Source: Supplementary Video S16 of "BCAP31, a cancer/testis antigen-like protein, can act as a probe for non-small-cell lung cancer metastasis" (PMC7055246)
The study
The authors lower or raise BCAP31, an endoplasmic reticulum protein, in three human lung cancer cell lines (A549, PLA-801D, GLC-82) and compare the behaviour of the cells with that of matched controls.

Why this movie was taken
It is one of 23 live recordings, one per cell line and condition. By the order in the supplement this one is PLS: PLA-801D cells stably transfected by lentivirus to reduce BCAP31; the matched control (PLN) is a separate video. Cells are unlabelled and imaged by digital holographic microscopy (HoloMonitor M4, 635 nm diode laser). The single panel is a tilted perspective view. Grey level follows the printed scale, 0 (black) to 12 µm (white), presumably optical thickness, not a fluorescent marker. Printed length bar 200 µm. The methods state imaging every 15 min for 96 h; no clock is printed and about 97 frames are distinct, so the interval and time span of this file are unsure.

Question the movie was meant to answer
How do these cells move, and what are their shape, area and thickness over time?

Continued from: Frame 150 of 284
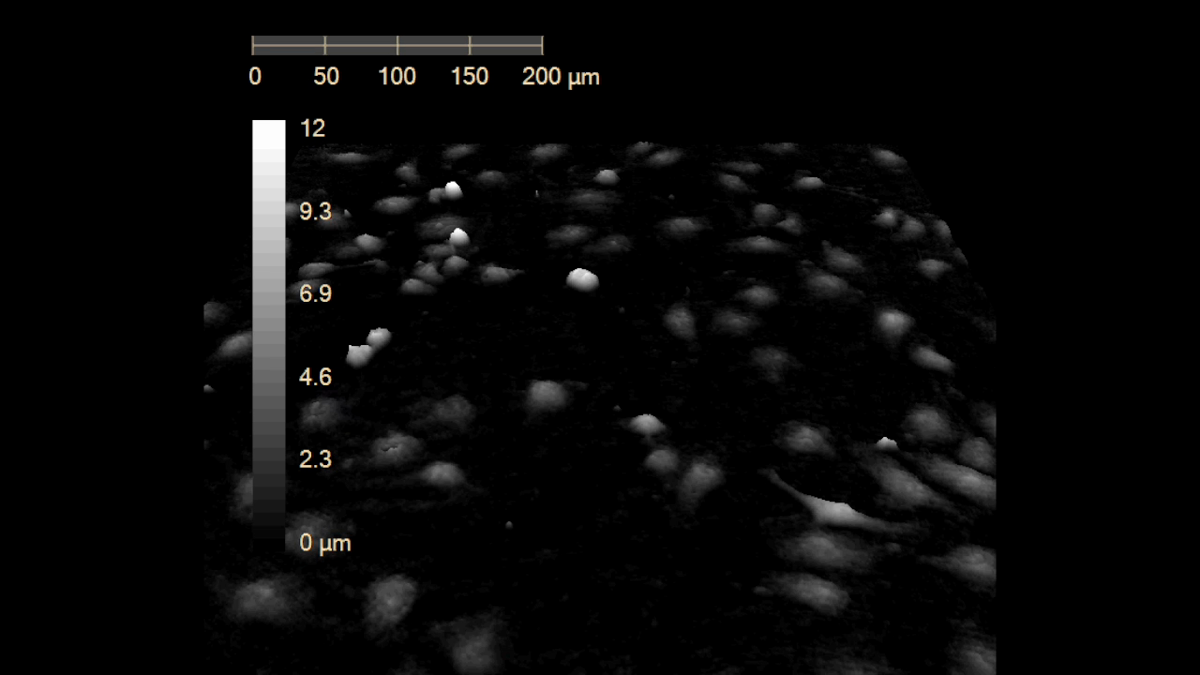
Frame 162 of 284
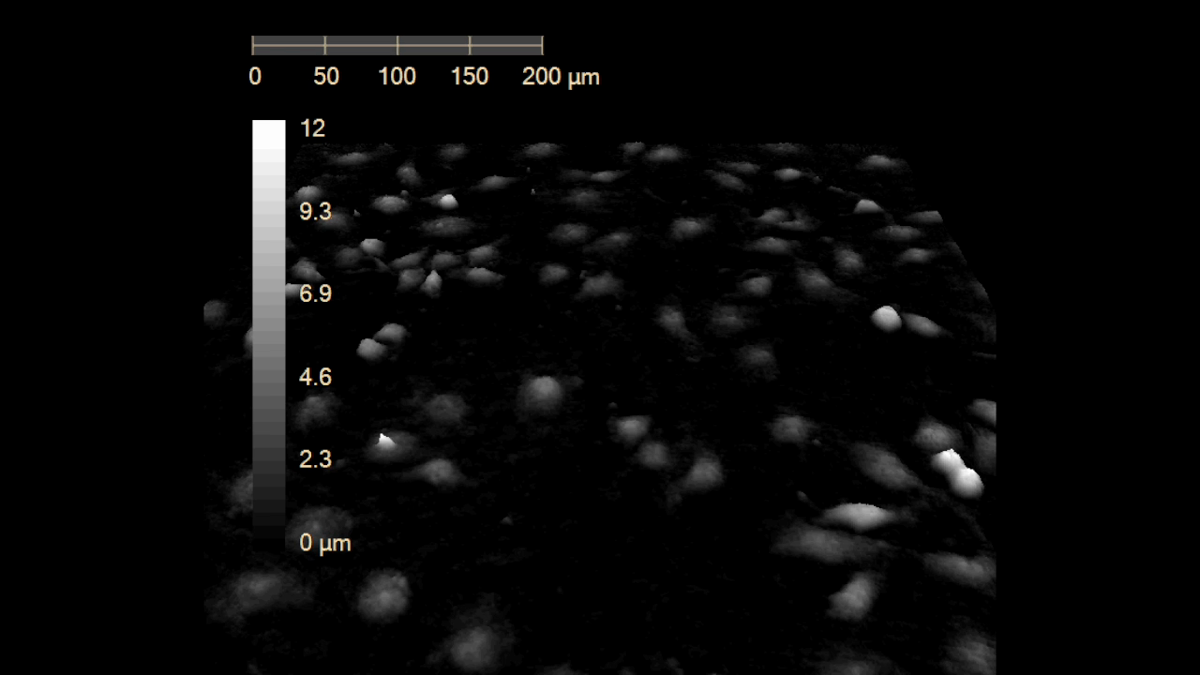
Mitosis continues on the right, and the suspected mitosis at the back is confirmed. The thick ball right of the back-left cluster becomes two low, separate cells within one image step, 15 minutes if images are that far apart, so this pair readheres unusually fast. At the right edge, a long, flat cell pulls in to a very thick body and then splits into a joined pair in two images, about 30 minutes. Behind it, another cell thickens to a ball, probably entering mitosis, while its neighbour rounds briefly and respreads, so rounding alone does not commit a cell to divide.

The stretched spindle at front right shortens, and its long left process thins to a barely visible thread ending in a small bead near its former tip. This fits an end still anchored while myosin tension draws the body in. A cell in front of it compacts, loses a short tail and moves right. The older bead is no longer distinguishable; it may have merged with, or been hidden by, the dividing cell, so its fate is unresolved.

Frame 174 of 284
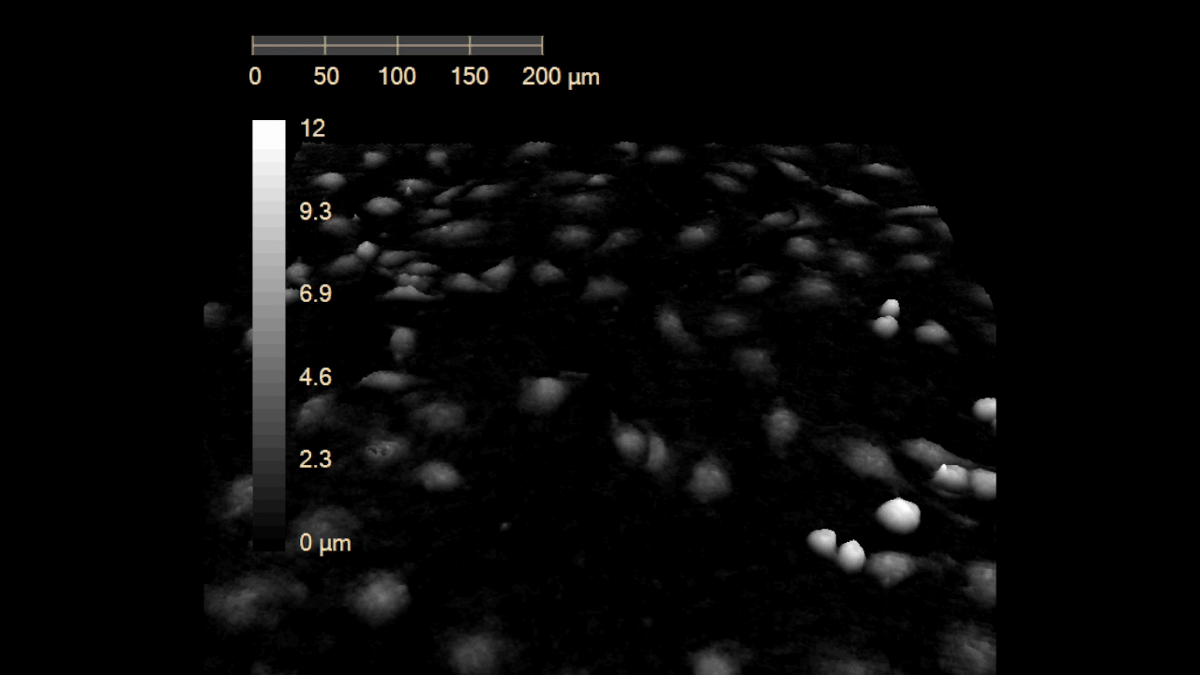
Mitosis sweeps through the front-right group. The broad, flat cell beside the stretched spindle pulls in to a very thick ball, then splits into two rounded, touching daughters, all in two images, about 30 minutes if they are 15 minutes apart. Such speed implies rapid adhesion loss and cortical stiffening, then furrowing. The spindle itself draws in its left process, still tipped by the bead, then its right end, and becomes a thick ball, probably entering mitosis too.

The suspected mitotic cell toward the back right divides, confirming that reading, while another cell at the right edge rounds up and stays thick. The right-edge daughters draw apart and lose thickness, and the unequal pair at left also flattens and separates, so entry into and exit from mitosis run side by side. Local clustering may reflect shared ancestry or chance; any BCAP31 effect still needs PLN.

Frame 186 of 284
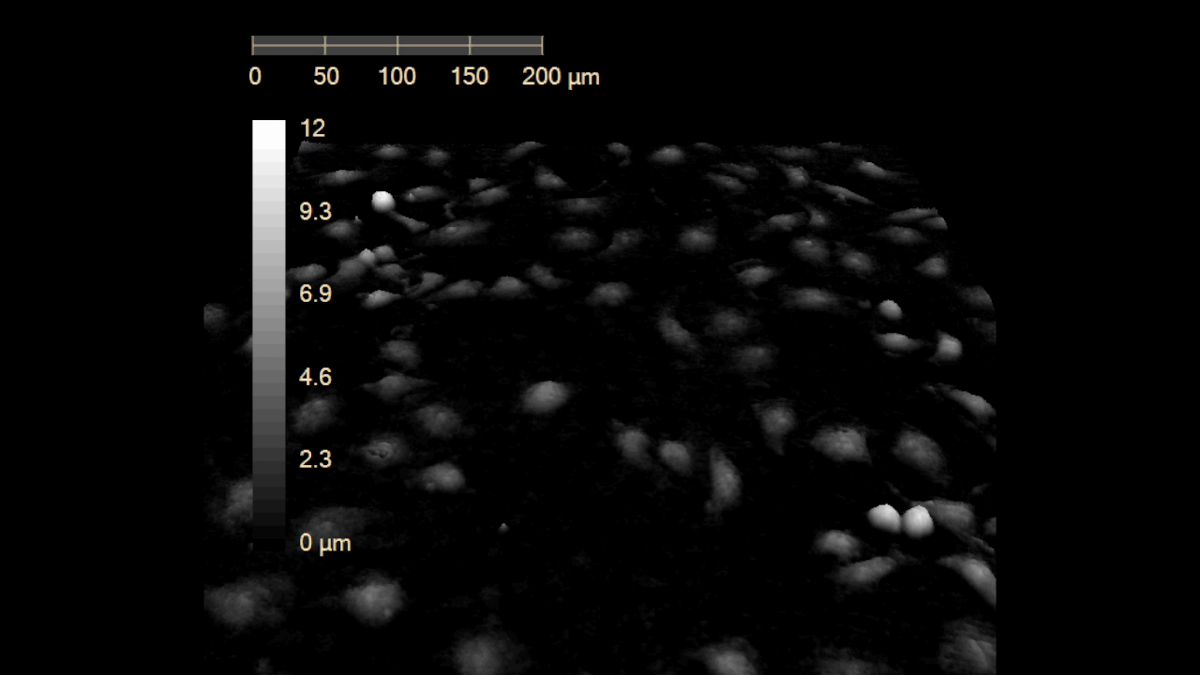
The former spindle completes mitosis, confirming last note's suspicion: it is still a very thick ball midway, then splits into two equal, touching daughters by the current frame. It is seen fully round in only two images, so the round stage lasted roughly half an hour if images are 15 minutes apart; that fits chromosome alignment followed by rapid furrowing, though chromosomes are not visible here. The earlier pair in front exits mitosis meanwhile. Both daughters lose thickness, one grows pointed corners and draws into a low spindle, and they separate within two images, about 30 minutes.

The round cell at the right edge relaxes into a tapered spindle without a visible division, although a sister could lie outside the field. In the back-right pair, the front daughter flattens while its sister stays round. A back-left cell thickens into a ball, probably entering mitosis.

Among interphase cells, the broad cell behind the new daughters draws out a tail, then retracts it and becomes compact, consistent with myosin-driven rear release. Two touching cells near the centre part, and their right-hand neighbour narrows into a crescent, probably polarising.

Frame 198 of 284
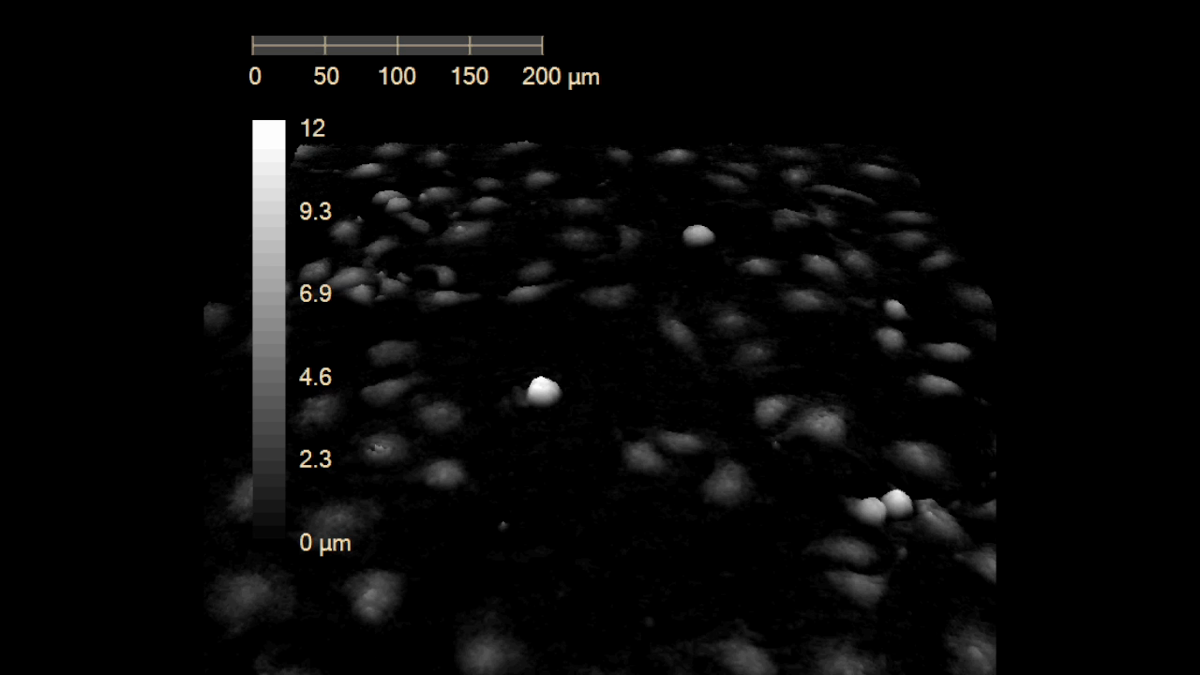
Two more cells are probably entering mitosis while earlier divisions finish. The compact cell left of centre, one of the thick cells present from the start and so far undivided, goes from low dome to very thick ball within one image, 15 minutes if that is the interval. A low, spread cell behind it rounds just as abruptly, only at the end. Both fit rapid loss of adhesion and cortical stiffening, but only division would confirm it. The back-left ball does divide, and its daughters are already losing thickness by the current frame.

The front-right daughters stay very thick for most of the interval, then swivel against each other; the left one thins first and puts out a faint skirt, probably its first new lamella. The older pair in front flattens further, so recovery continues for about an hour after cleavage.

Behind them, the broad cell arches around a concave front edge, then swings toward its left neighbour, whose tail retracts, perhaps leaving a small bead. The crescent near the centre relaxes into a low dome, so the polarisation I suggested was transient. The flattened back-right daughter also gathers up again, showing that respreading is reversible.

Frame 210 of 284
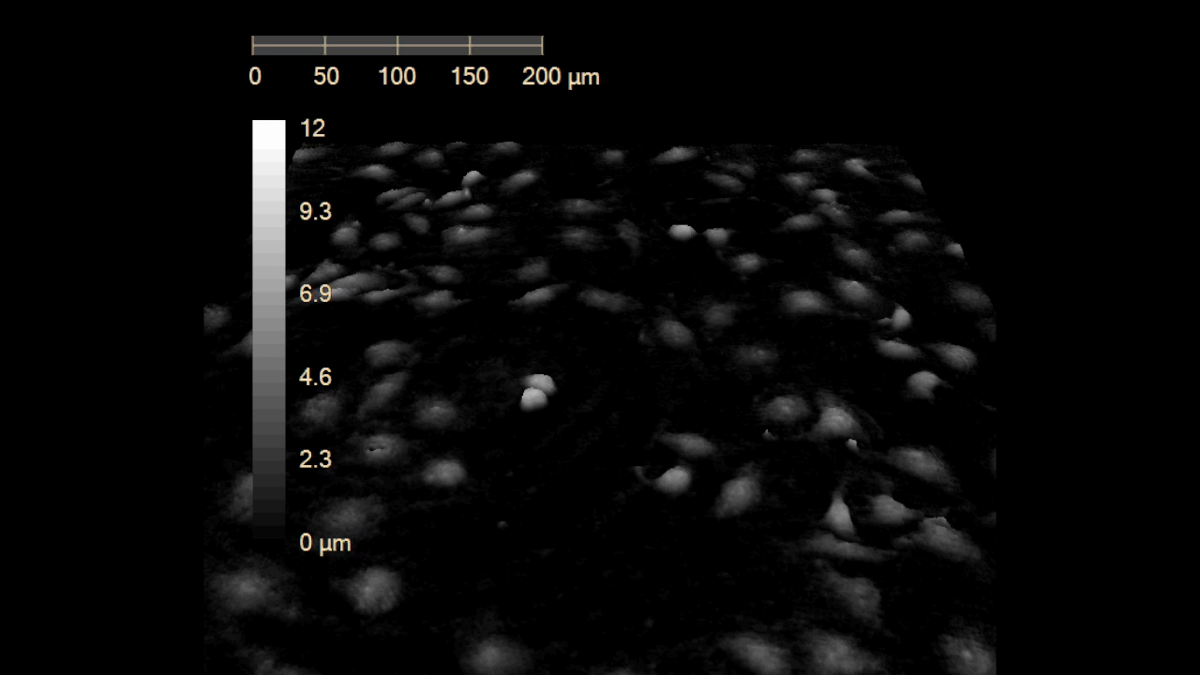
Both suspected mitoses are now confirmed, and their daughters leave cytokinesis differently. The central cell splits first, and its daughters swivel but stay thick and pressed together. The back cell is still a very thick, slightly widened ball midway, then within one image (15 minutes if that is the interval) becomes two lower daughters already drawn apart. Adhesion probably recovers faster in this pair.

At front right, the daughters finally lose their thickness. The right one, which had lagged, spreads into a low cell, while the left narrows into a flask with one long process, probably still anchored at its tip.

The broad cell behind them withdraws its left tail from the small bead, which stays put, and a second bead appears at its front edge. This strengthens the case for membrane remnants left at old adhesions. A low cell to its left thickens into a dome with a thin, curved tail, fitting contraction against a held rear. In the back-right pair, the front sister flattens again, so its gathering was temporary.

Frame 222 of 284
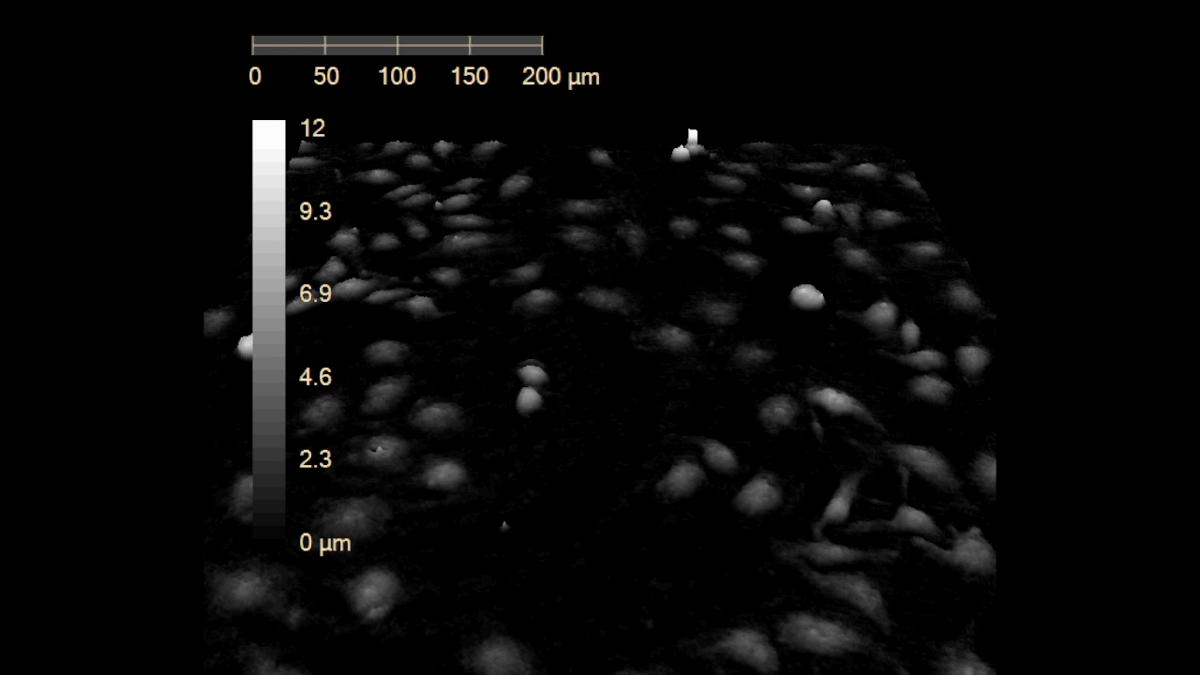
Mitotic entry resumes at three sites while recent daughters re-adhere. Right of centre, a broad domed cell is unchanged midway, then becomes a very thick ball within one image, 15 minutes if that is the interval. A left-edge cell rounds just as late; both are probably entering mitosis. A cell at the rear margin thickens earlier and now looks like a pair, though clipping at the image edge makes that division uncertain.

The daughters of the central cell thin and move slightly apart but remain in contact, while the back pair is now flat. The front-right sisters stretch into a spindle and a body with thin processes, consistent with contraction between held ends.

The broad cell behind them gathers into a thick, elongated body and moves back, its front bead giving way to trailing strands, so that bead was probably still-attached rear membrane rather than a shed remnant. To its left, the tailed cell loses its tail and spreads low, supporting rear release.

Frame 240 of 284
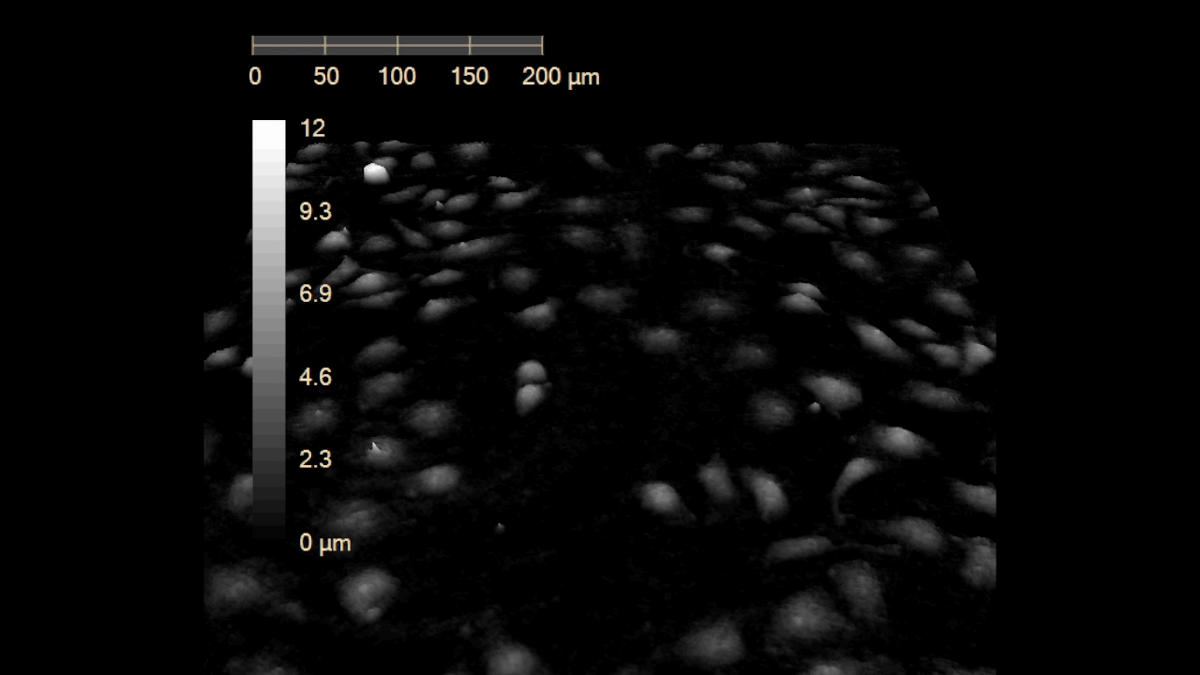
All three suspected mitoses are now supported. The ball right of centre thickens further, then splits into a stacked pair that is already losing height by the current frame, three images later, or about 45 minutes if they are 15 minutes apart. The rear-margin pair and the left-edge ball are replaced by low neighbouring cells, so both probably divided and readhered, though the field edge and scale bar hide part of the process. A back-left cell rounds abruptly at the end, probably the next mitosis.

The central daughters show that recovery can reverse: one spreads into a curved skirt around its sister, then both gather again into compact, touching domes.

At front right, the broad cell's trailing strands shrink into a bead, and its body widens beside it; whether they remain connected is unclear. The spindle-shaped sister arches over a long tail, while the thin strand beside it fades as the cell behind it thickens and shifts backward, consistent with contraction and rear release.

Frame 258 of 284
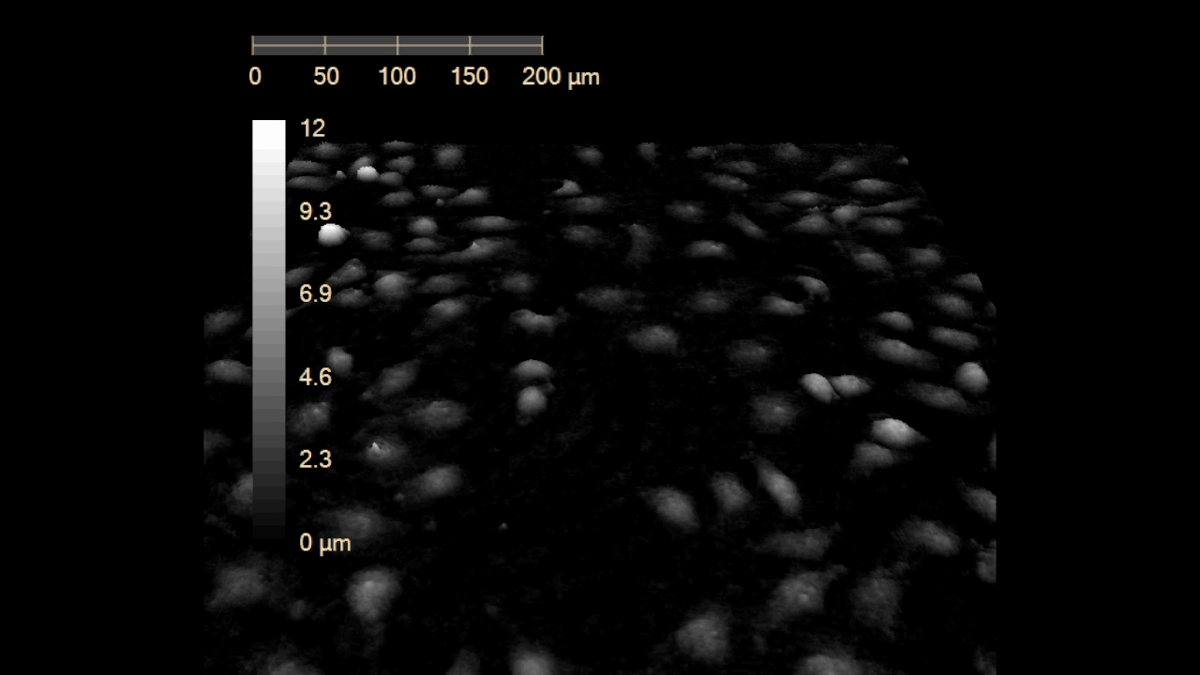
The broad cell at front right goes through a whole mitosis: it stays low and spread beside its bead, then becomes a very thick, already widened ball within one image, 15 minutes if that is the interval. In the next two images it cleaves into two bright daughters and both lose much of their thickness while still touching. Fast cortical stiffening and furrowing are followed almost at once by relaxation. The bead disappears as the cell rounds, so it was probably still tethered and drawn in, though the ball could hide it.

In front, the arched sister loses its long tail and gathers against the thicker cell behind it, which is a neighbour rather than its own sister. It leaves faint fragments along the tail's former path, consistent with rear release and retraction fibres. Its true sister stays low and apart, further forward, so the two have dispersed.

The back-left ball also divides, confirming mitosis; one daughter stays thick while the other flattens. A neighbour in front rounds steadily into a bright ball, probably the next to divide. The central daughters ease apart, and one of the pair right of centre curls into a thin crescent.

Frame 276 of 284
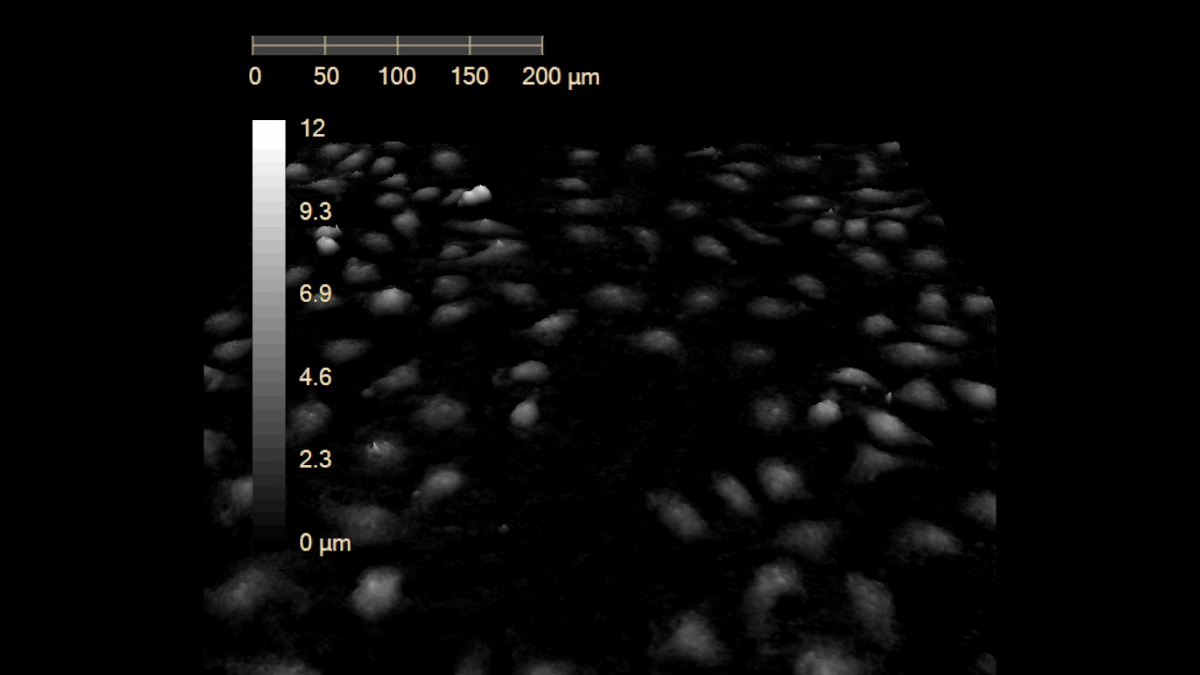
The newest front-right daughters now go from joint respreading to dispersal. They lengthen side by side, then the left one gathers into a dome while its sister arches over it, stretching a long tail toward the touching neighbours in front. By the current frame that tail is gone, the arched cell is a short, low lens, and two small beads lie along the tail's path. Probably its end stayed anchored until myosin tension broke or peeled it away, leaving membrane fragments. Of those touching neighbours, which are not sisters, the thick one loses height and draws out a point, while the other spreads into a triangle.

Mitosis continues behind. The suspected back-left ball divides, confirming that reading, and its daughters stay tight and thick. To its right, a low cell rounds abruptly midway and ends as an elongated, apparently two-lobed body, probably in cytokinesis.

The crescent right of centre relaxes into a low dome away from its sister, so its curl was transient. A front cell bends around a concave edge, perhaps polarising.

